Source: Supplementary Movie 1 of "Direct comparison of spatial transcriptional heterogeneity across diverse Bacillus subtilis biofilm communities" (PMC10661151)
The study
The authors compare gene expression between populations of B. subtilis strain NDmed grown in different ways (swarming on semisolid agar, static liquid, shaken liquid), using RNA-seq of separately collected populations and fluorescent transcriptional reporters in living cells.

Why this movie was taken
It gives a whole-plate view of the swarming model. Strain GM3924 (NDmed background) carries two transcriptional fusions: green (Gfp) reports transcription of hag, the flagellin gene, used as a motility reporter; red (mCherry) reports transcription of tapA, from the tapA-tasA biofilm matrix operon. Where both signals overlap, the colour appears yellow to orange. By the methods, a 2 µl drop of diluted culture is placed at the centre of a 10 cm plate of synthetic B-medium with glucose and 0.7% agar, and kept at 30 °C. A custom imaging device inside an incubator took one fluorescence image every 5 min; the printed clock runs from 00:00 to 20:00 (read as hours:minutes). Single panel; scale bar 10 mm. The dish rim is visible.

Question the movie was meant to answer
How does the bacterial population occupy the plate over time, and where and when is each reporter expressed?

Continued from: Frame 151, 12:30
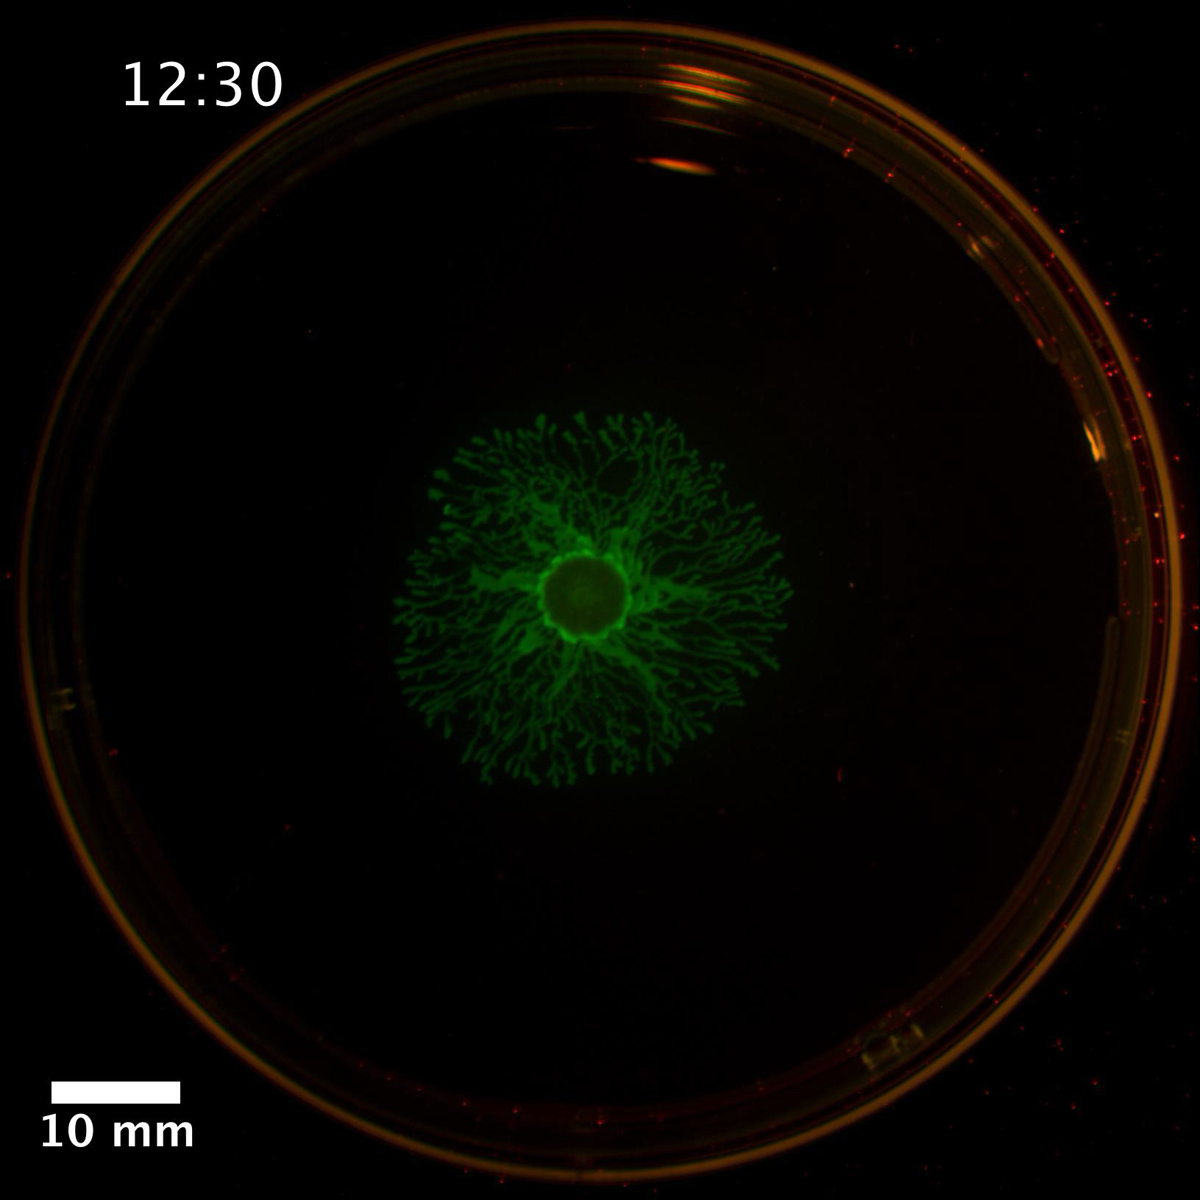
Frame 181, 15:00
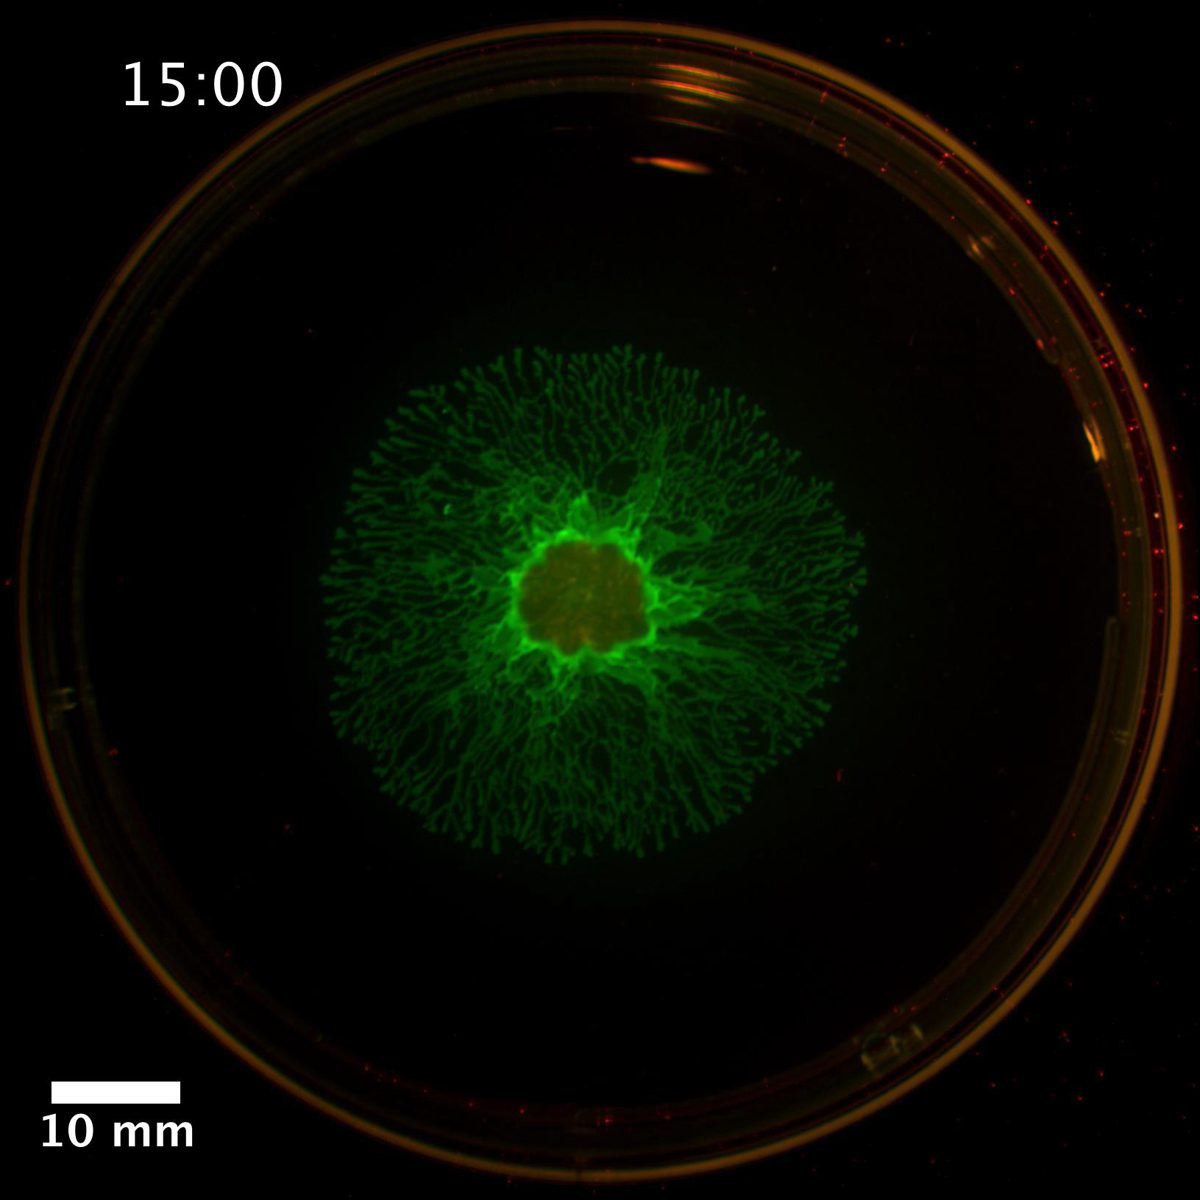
The community now has an expanding matrix-expressing core inside a motile swarm. The tapA signal leaves its faint plateau at about 12:40 and then climbs ever faster, most clearly after about 14:10, becoming patchy with brighter spots by 15:00. This rise, unlike the earlier faint signal, is too steep to be autofluorescence alone. Hag signal in the core recovers as well, by nearly half from about 13:00, so the layer is probably thickening with both cell types or accumulating both stable proteins.

The core widens to 9–10 mm, roughly 0.6 mm per hour in radius, and its border becomes lobed and notched. Either the dense colony pushes outward by growth, perhaps aided by matrix-driven osmotic swelling, or cells at the inner rim switch programmes as crowding advances; both may act. The hag-expressing rim moves outward with it and brightens. Beyond about 7 mm from the centre, hag signal rises along much the same course at each distance once the front has passed, which favours local growth and layering over a wave launched from the core.

The dendrite front still advances at slightly over 2 mm per hour, reaching about 41 mm across without detectable tapA.

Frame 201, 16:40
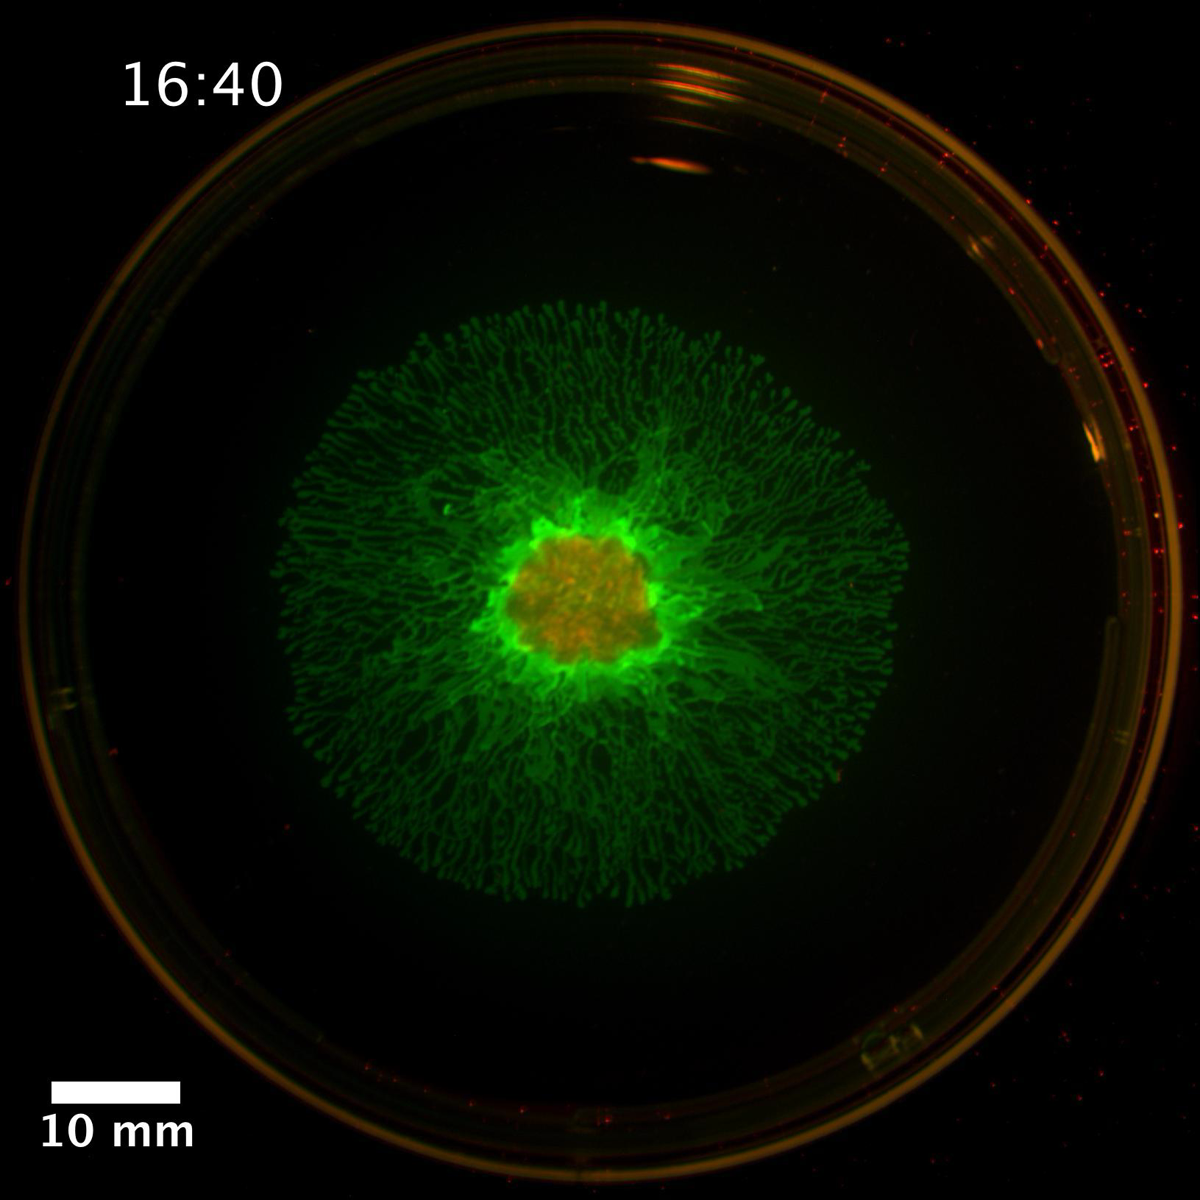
The core is intensifying its matrix programme while the motile belt around it thickens. TapA reporter signal climbs continuously, most clearly from about 15:35, and the patches spread into a mottled, nearly core-wide pattern, with one dimmer band across the core filling last. Gfp in the core keeps rising too. Vertical thickening would raise both signals, as would motile and matrix-producing cells intermixed in the core; light scattered from the bright rim may add to the Gfp.

The core reaches about 11 mm, widening somewhat more slowly than before, at roughly 0.4–0.5 mm per hour in radius. Around it, the hag-expressing rim brightens and broadens outward, merging dendrite bases into a nearly continuous belt. Outside the rim, signal continues to depend mainly on how long ago the front passed, so growth and layering in place are the likeliest source, with migrants only a possible addition. The dendrite front still advances slightly over 2 mm per hour, to 47–49 mm across. TapA remains undetectable in the outer dendrites, consistent with expression following crowding rather than surface contact alone, although a weak excess is beginning just outside the core's border.

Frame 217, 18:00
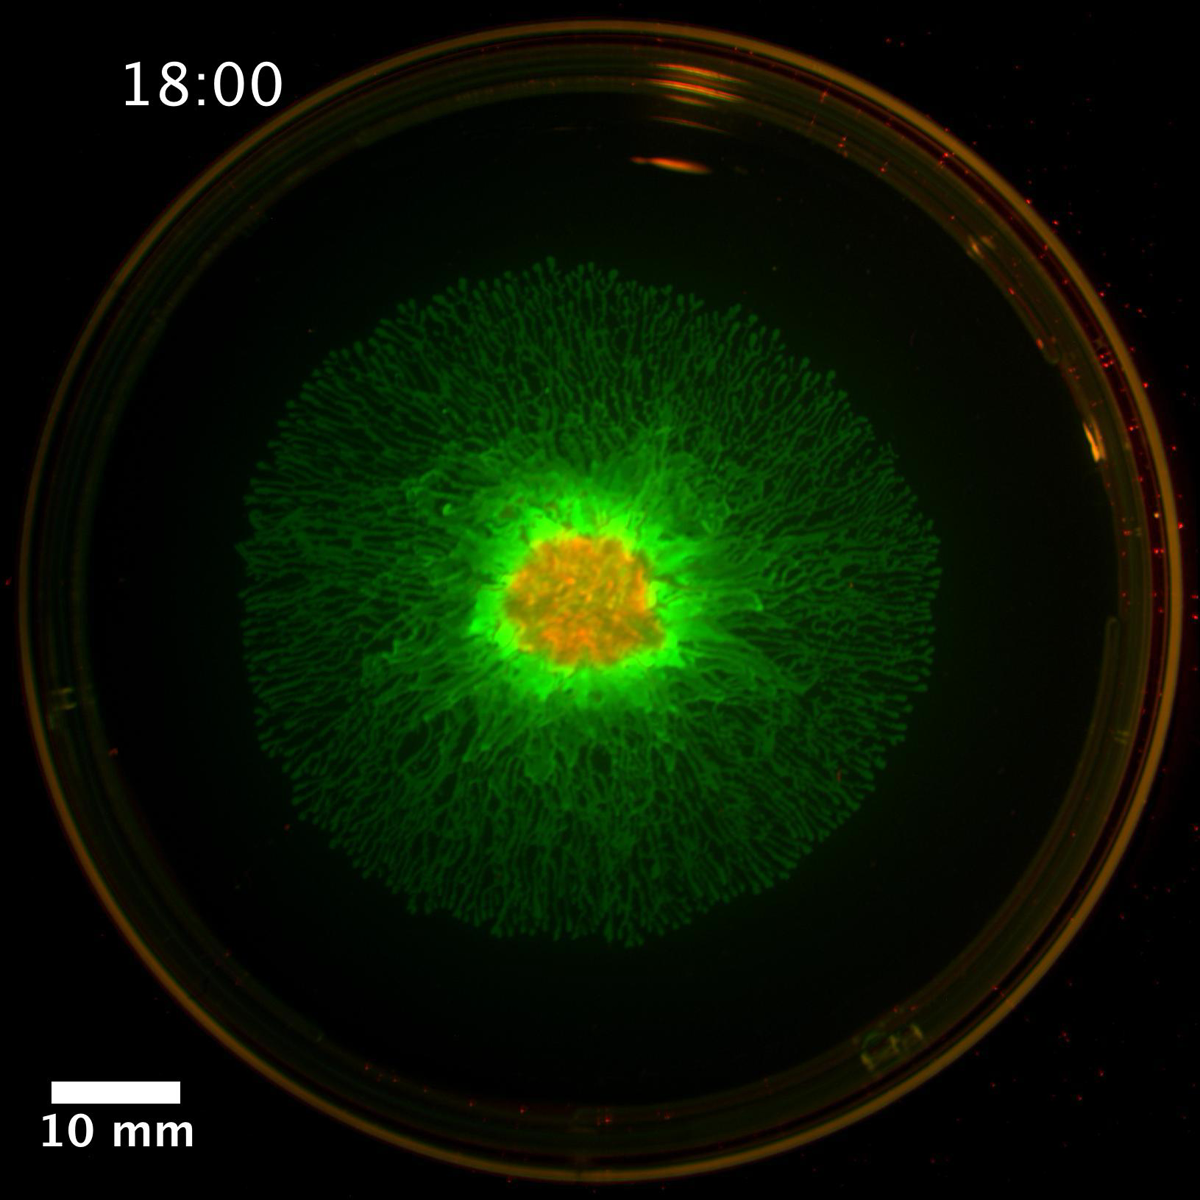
The core's border slows sharply while its matrix programme keeps intensifying and starts to reach beyond that border. The border creeps from about 11 to 12 mm, at 0.1–0.3 mm per hour in radius, and keeps its lobed outline, while mottled tapA signal climbs steadily inside. More matrix-producing cells, a thicker layer or accumulating stable mCherry could each raise it. In the belt 1 mm or so outside, tapA signal in excess of Gfp spill-over is faint but rises about fivefold while the core gains less than twofold. Glow from the core should scale with the core, so belt cells are probably starting tapA transcription. The visible edge is therefore not the limit of matrix expression.

The hag-expressing belt brightens and fills gaps over the dendrite bases, probably through growth and layering in place. From about 17:20, small spots of weaker hag signal appear within it. They lie on sheets and threads that were earlier brighter than their surroundings, and their tapA signal is slightly higher than around them, so long-colonised patches may be raising hag output less and beginning matrix expression.

The dendrite front reaches about 54–55 mm across, still advancing about 2 mm per hour without detectable tapA.

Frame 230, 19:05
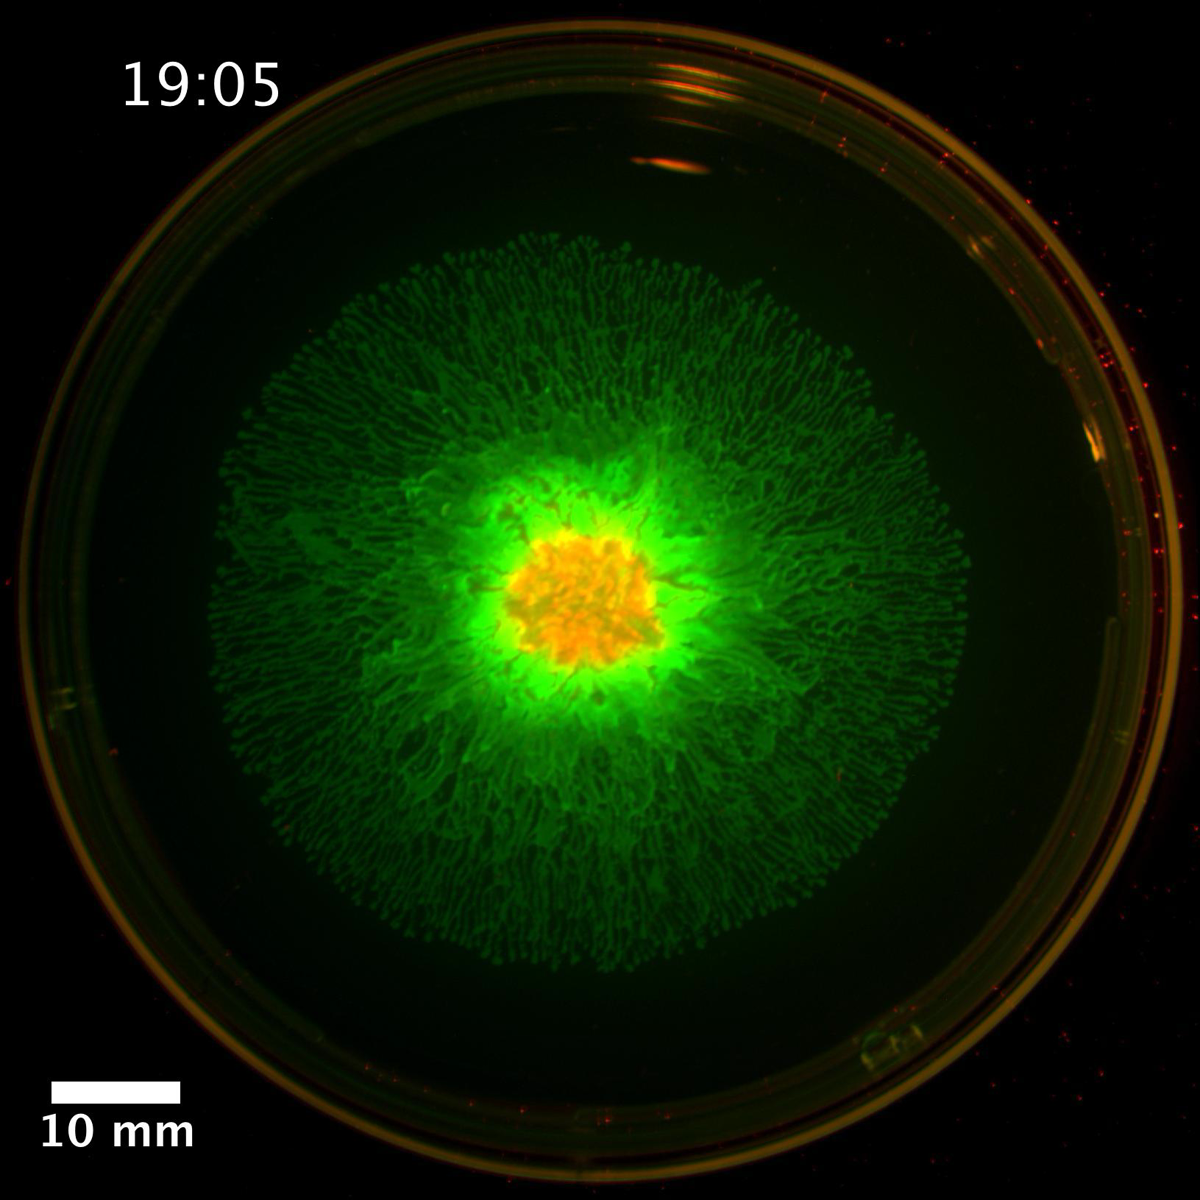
The core keeps its matrix programme rising, tapA expression spreads into the inner belt, and the swarm edge moves on. TapA signal climbs across the core and approaches the display's ceiling in places, which makes its dimmer patches seem to fill. The lobed border changes little, at about 12 mm. Gfp in the core rises too, so the layer is probably thickening with mixed or dual-reporting cells, or accumulating stable fluorescent proteins. The overlap fringe outside the border strengthens faster than the core and is structured, with tapA-positive patches and streaks along former dendrites and sheets. Smooth glow alone would not look like this, so inner-belt cells are probably transcribing tapA, although glow adds to it.

The hag-expressing belt brightens and extends outward, filling spaces between dendrite bases. The weak-hag spots sharpen into dim threads and patches. They follow ground that was colonised early, and their Gfp rises, only more slowly than in their surroundings, so they are not empty channels. Older, denser patches whose hag transcription has slowed are more likely, much as happened earlier inside the core border.

The front reaches about 58–59 mm across, still advancing roughly 2 mm per hour without detectable tapA.

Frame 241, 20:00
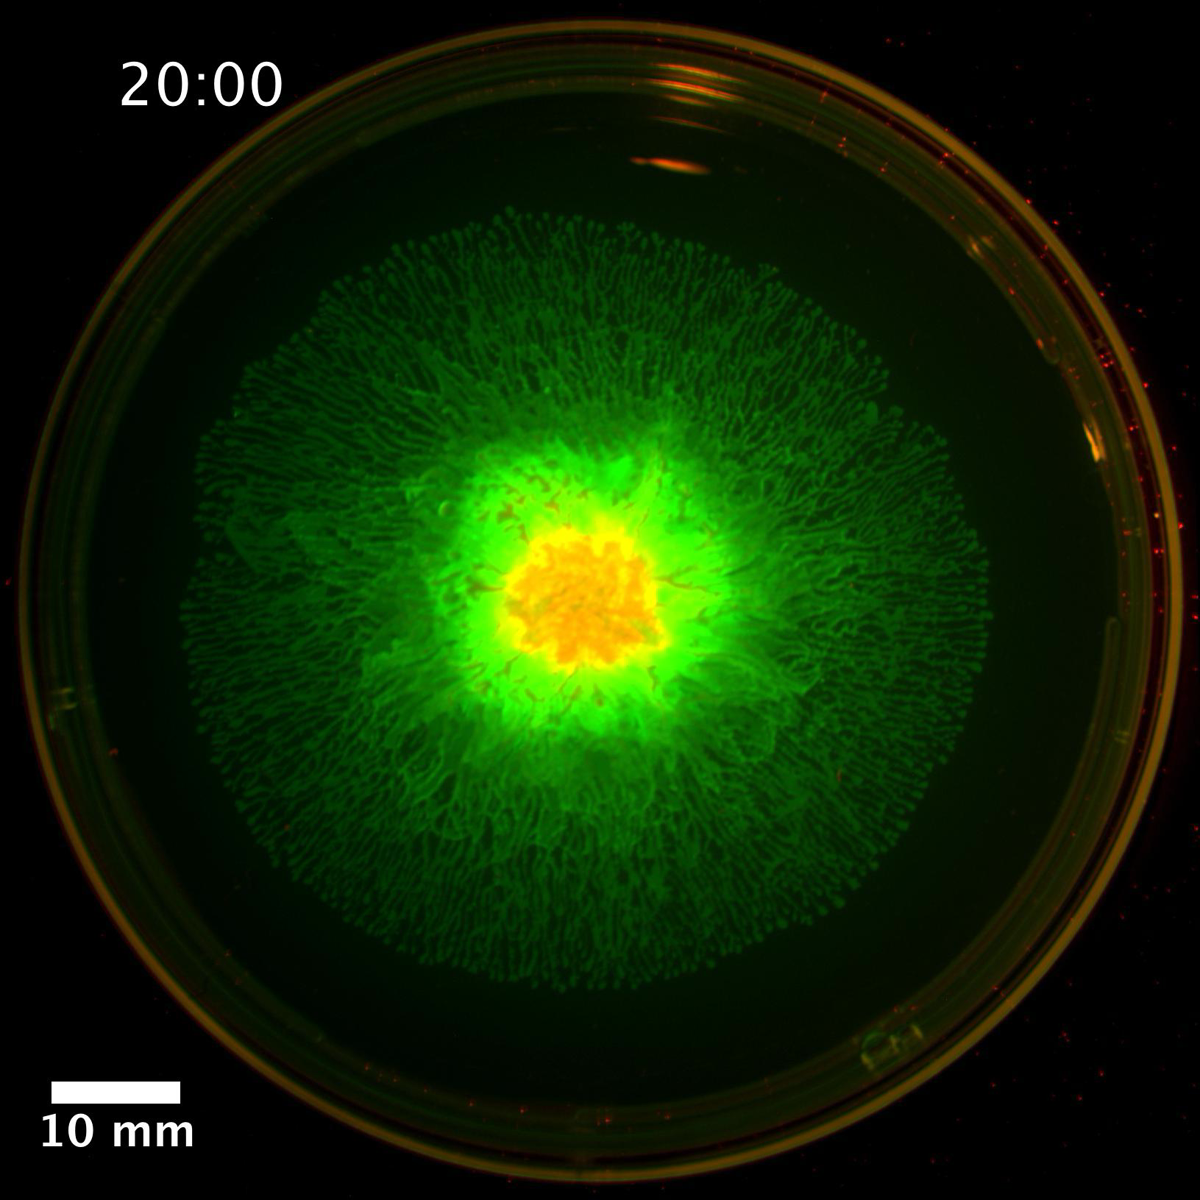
The community ends the recording with matrix expression strongest around the crowded origin, motility expression throughout the spreading swarm, and a widening zone between them where both reporters are bright. The tapA signal in the core has reached the display's ceiling, so its even look cannot be read as uniform expression and any further rise is hidden. Outside the core, where the display is not full, tapA signal keeps climbing in the inner belt, most broadly on the side where sheets of dense growth extend farthest. The lobed border itself barely moves, so tapA expression is probably spreading into the belt ahead of it, with glow from the core adding some signal.

The hag-expressing belt brightens and spreads 1–2 mm farther over the dendrite bases, probably through growth and layering in place. Its dim threads keep their positions and gain Gfp; their fading contrast partly reflects surroundings that have reached the ceiling.

The front reaches about 62 mm, gaining 1.8–1.9 mm per hour, with uncolonised agar ahead and no detectable tapA. This is slightly slower than the 2.2–2.4 mm per hour of mid-swarm, perhaps from drying agar or falling nutrients. Matrix induction at the centre has not halted swarming at the edge.

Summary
*B. subtilis* spreads here by sending motile cells out from a crowded founder colony, which later starts a matrix programme without stopping the spread. For over six hours the founders stayed within a 3 mm inoculum while hag signal rose, probably multiplying until density, flagella and surfactin allowed swarming. Buds broke out from about 06:25 and became about ten dendrites by 07:30. Repeated tip splitting then filled a widening disc whose front advanced 2.2–2.4 mm per hour, easing to 1.8–1.9 near the end, reaching 30 mm across at 12:30 and about 62 mm at 20:00.

A very faint tapA-channel signal appeared in the founder colony from about 09:20 and levelled off by 11:00; the unmistakable rise began after about 12:40. Core hag signal halved between 10:00 and 12:20 as the colony spread, then recovered. The core widened to about 11 mm by 16:40, then slowed sharply, while tapA signal kept rising inside and, more weakly, outside its border. A bright hag-positive belt built up over the dendrite bases, mainly as expected of growth and layering in place. Crowding and nutrient depletion, acting through Spo0A and SinI, could explain the central matrix induction, but the movie measures neither.

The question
The movie answers clearly at whole-plate scale. The population occupies the plate radially, from inoculum (00:00) to separate dendrites (07:30), a branched disc (12:30) and a wide swarm with bare agar still outside it (20:00). Hag reporter is visible early and in every colonised zone, strongest late in the belt around the core. Clear tapA expression follows swarming by hours, is strongest in the core, and from about 17:00 probably extends into the inner belt (18:00, 20:00). The dendrite front shows none.

Single cells are answered only partly: overlap does not show whether one cell expresses both genes, stable proteins blur when transcription occurred, weak tapA expression in thin dendrites could go undetected, and the display is full in the core by the end.

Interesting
1. The core's lobed border nearly stopped after about 16:40, yet tapA signal rose proportionally faster just outside it than inside. Expression and border are therefore probably separate things; the border may mark a change in thickness or hag level. I am confident of the slowing, fairly confident of the spread. Confocal sections with a constitutive reporter and short-lived fluorescent proteins would separate thickness from transcription; a tapA or tasA mutant would test whether matrix holds the border.

2. Beyond the core and its rim, hag signal at each distance followed much the same course after the front passed. This favours local growth, layering or Gfp accumulation over a second wave of migrants from the core, although migration is not excluded close to the rim. Photoconverting cells at the core rim, or tracking sparse labelled cells, would decide.

3. Dim threads and patches in the belt (17:20–20:00) lay on early-colonised ground that had been brighter than its surroundings. Their hag signal rose more slowly than their neighbours', and early on their tapA signal was slightly higher. They may be older, denser patches changing programme rather than empty channels; wrinkles or shadows are alternatives. My confidence in the cause is low. Surface profiling, cell staining and single-cell imaging of both reporters would test it.

